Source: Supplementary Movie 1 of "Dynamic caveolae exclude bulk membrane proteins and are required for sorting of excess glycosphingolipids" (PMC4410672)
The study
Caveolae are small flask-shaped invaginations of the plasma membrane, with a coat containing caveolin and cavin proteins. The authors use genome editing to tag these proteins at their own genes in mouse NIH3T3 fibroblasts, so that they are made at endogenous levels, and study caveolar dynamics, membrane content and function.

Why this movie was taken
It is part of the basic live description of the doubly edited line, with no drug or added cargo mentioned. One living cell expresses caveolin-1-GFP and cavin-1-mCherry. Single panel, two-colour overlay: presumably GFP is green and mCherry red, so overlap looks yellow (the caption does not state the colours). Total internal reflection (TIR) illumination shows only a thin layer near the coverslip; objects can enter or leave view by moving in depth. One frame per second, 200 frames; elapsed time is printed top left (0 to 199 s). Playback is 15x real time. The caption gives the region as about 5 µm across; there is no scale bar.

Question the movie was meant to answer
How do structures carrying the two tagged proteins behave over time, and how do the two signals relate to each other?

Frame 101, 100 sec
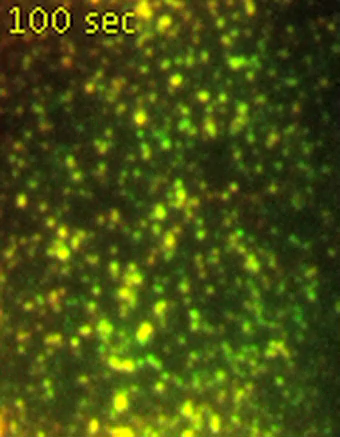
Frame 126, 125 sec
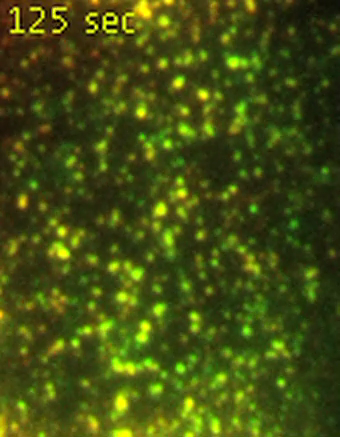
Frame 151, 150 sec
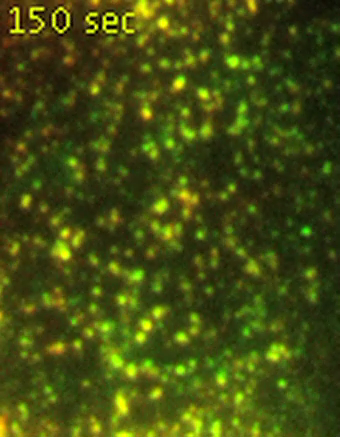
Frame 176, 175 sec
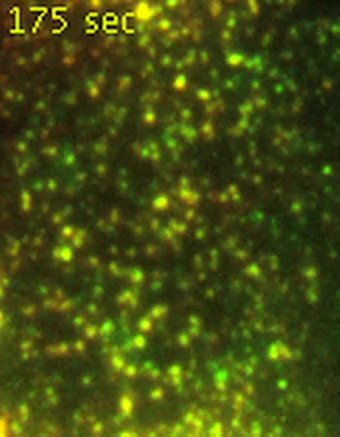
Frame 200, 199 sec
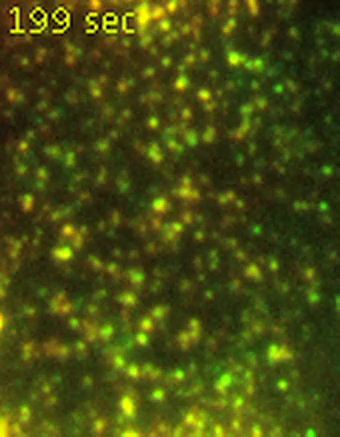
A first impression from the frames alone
A small caveolin-1-rich, cavin-1-poor class moves, docks and stays distinct, and stands out more in one region late in the movie. Seen in frames: a caveolin-1-rich punctum runs in at 93-95 s, docks beside a coated unit, then hops and creeps. Others appear later on the right and keep about half or less of their neighbours' relative cavin-1, even while still. Exposure lag cannot explain a low ratio in a still object. Established: mature caveolae carry cavin-1, while caveolin-1 can exist without it in flattened membrane or in endosomal and exocytic carriers. Inference: these may be carriers in which coat and membrane are separable, or uncoated scaffolds kept apart from the coated pool. None is clearly seen to acquire cavin-1 after docking.

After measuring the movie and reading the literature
A few caveolin-1 spots carry little cavin-1
In one cell making both tagged caveolar proteins at natural levels, three bright caveolin-1 spots, two of which arrive or hop about, kept well under half the usual cavin-1 signal for 24 to 48 seconds.

What the objects are cannot be tested here: the movie has no organelle or fusion marker and only a compressed overlay. What can be tested is whether some caveolin-1 spots truly carry less cavin-1, since the source paper says movers and static spots share one ratio.

Three do, in one cell. At frame 95 a green punctum appears, streaks to a coated cluster, parks and later hops away. Its red/green ratio is 0.21-0.28 for 48 s, where neighbours have about 0.6. A second comes into focus from a blur and holds 0.20-0.25 for 40 s. A third resolves beside a yellow unit and holds 0.24-0.26 for 24 s, then 0.30-0.33. What looked like coat loss there is two neighbours separating.

Compression is not the cause. Planted spots with normal ratios came back normal, and spots with no red read only 0.05-0.09. The same test suggests the three objects keep some red, so they are cavin-poor rather than proven cavin-free. Exposure lag fails because the ratio is low while they are near-still; a channel offset was corrected.

As a class the case is weaker. Of 451 bright tracks, 23 are unusually cavin-poor and one cavin-rich, a one-sided tail and not a separate peak. The right-third claim fails: the middle third has more low-ratio tracks from the start. Movement does not define them either: none of the ten widest-ranging tracks falls below 0.38, although ratios drift lower with displacement, perhaps partly through lag. Among four other movies, one repeats it measurably (Movie 6, 16 of 397 below half, three isolated), two are weak and one shows none.

The inferred explanation is membrane carriers with an incomplete coat. Caveolin leaves the Golgi in vesicles and meets cavin after reaching the surface (PMC3754886), over about 25 minutes (PMC3903133), so no gain within a minute is expected. Residual cavin-1 makes a partly uncoated endosomal or recycling carrier nearly as likely. Both cavin-1 alleles are tagged, which argues against hidden cavin-1. Endosomes shown in Fig. 3 and Supplementary Fig. 6 do carry cavin-1.

The paper shows cavin-devoid spots only after overexpression. What remains new is small: three tracked cavin-poor spots at endogenous expression. Raw channels, Golgi release and endosomal markers would decide between the carriers.

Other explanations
1. Endosomal/recycling carriers with part of the coat lost (about 30%). For: residual red; caveolin endosomes exist in this line. Against: the endosomes the paper shows have cavin-1 (Fig. 3; Supp. Fig. 6). Transferrin at low-cavin spots of Supp. Movie 6 is inconclusive on a crowded background.
2. Flat scaffolds or dolines (about 12%). For: many low-ratio tracks hardly move. Against: A hops and docks, B arrives from blur.
3. Composite, registration, illumination or compression artefact (under 5% for A and B; about 15% for the tail as a class). Against: 1-row offset corrected; normal neighbours; planted 0.65 spots read 0.67-0.70; Supp. Movie 6 has separate panels. For: ratio tail includes dim, crowded tracks.
4. Exposure lag. Rejected for A, B and D, which stay low while near-still with no displaced red twin; may explain part of the fall of ratio with movement (Fig. 2a).
5. Tag effects (dark mCherry, GFP mis-sorting), about 8%; not excluded.
6. Cavin-1 shed in place: no event seen; the one candidate, D, is two objects.

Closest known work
Nearest: PMC4410672 (opened, the source): cavin-devoid caveolin-1-GFP spots under overexpression. Same: caveolin spots short of cavin-1. Left as new: 3 such spots tracked live at endogenous expression, which qualifies the same-ratio statement. PMC3754886 (opened at passages): caveolin leaves the trans-Golgi by vesicle and meets cavins after surface delivery; predicts such carriers, no live tracking in passages read. PMC3903133 (opened at passages): cites Hayer 2010 for 25 min cavin association; Hayer not found or read. PMC7239661 (opened at passages): TIRF tracking of Cav1-mCh, 4% lacking EHD2 and less stable; different partner. PMC7939723 and PMC7875971 (opened at passages): nothing matching; the latter has mutant Cavin1 with endosomal CAV1 clusters. PMC6614455 and PMC9859760 (abstracts only): scaffolds and dolines, not moving carriers.

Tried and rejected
Per-frame ratio threshold: noisy, not right-specific. Tracks before registration: offset found, corrected in a check. Object C: 0.33-0.52, at frame margin. B after t170 and A after t144 in a check: tracker jumps. D as coat loss: two objects. My earlier statement that residual red could be pure compression: not supported, zero-red plants read only 0.05-0.09. Mobility as the class's defining trait: fails. Supp. Movie 5 top hits: clipped panel or arrow; Supp. Movie 6 hits at x88-104: saturated patches.

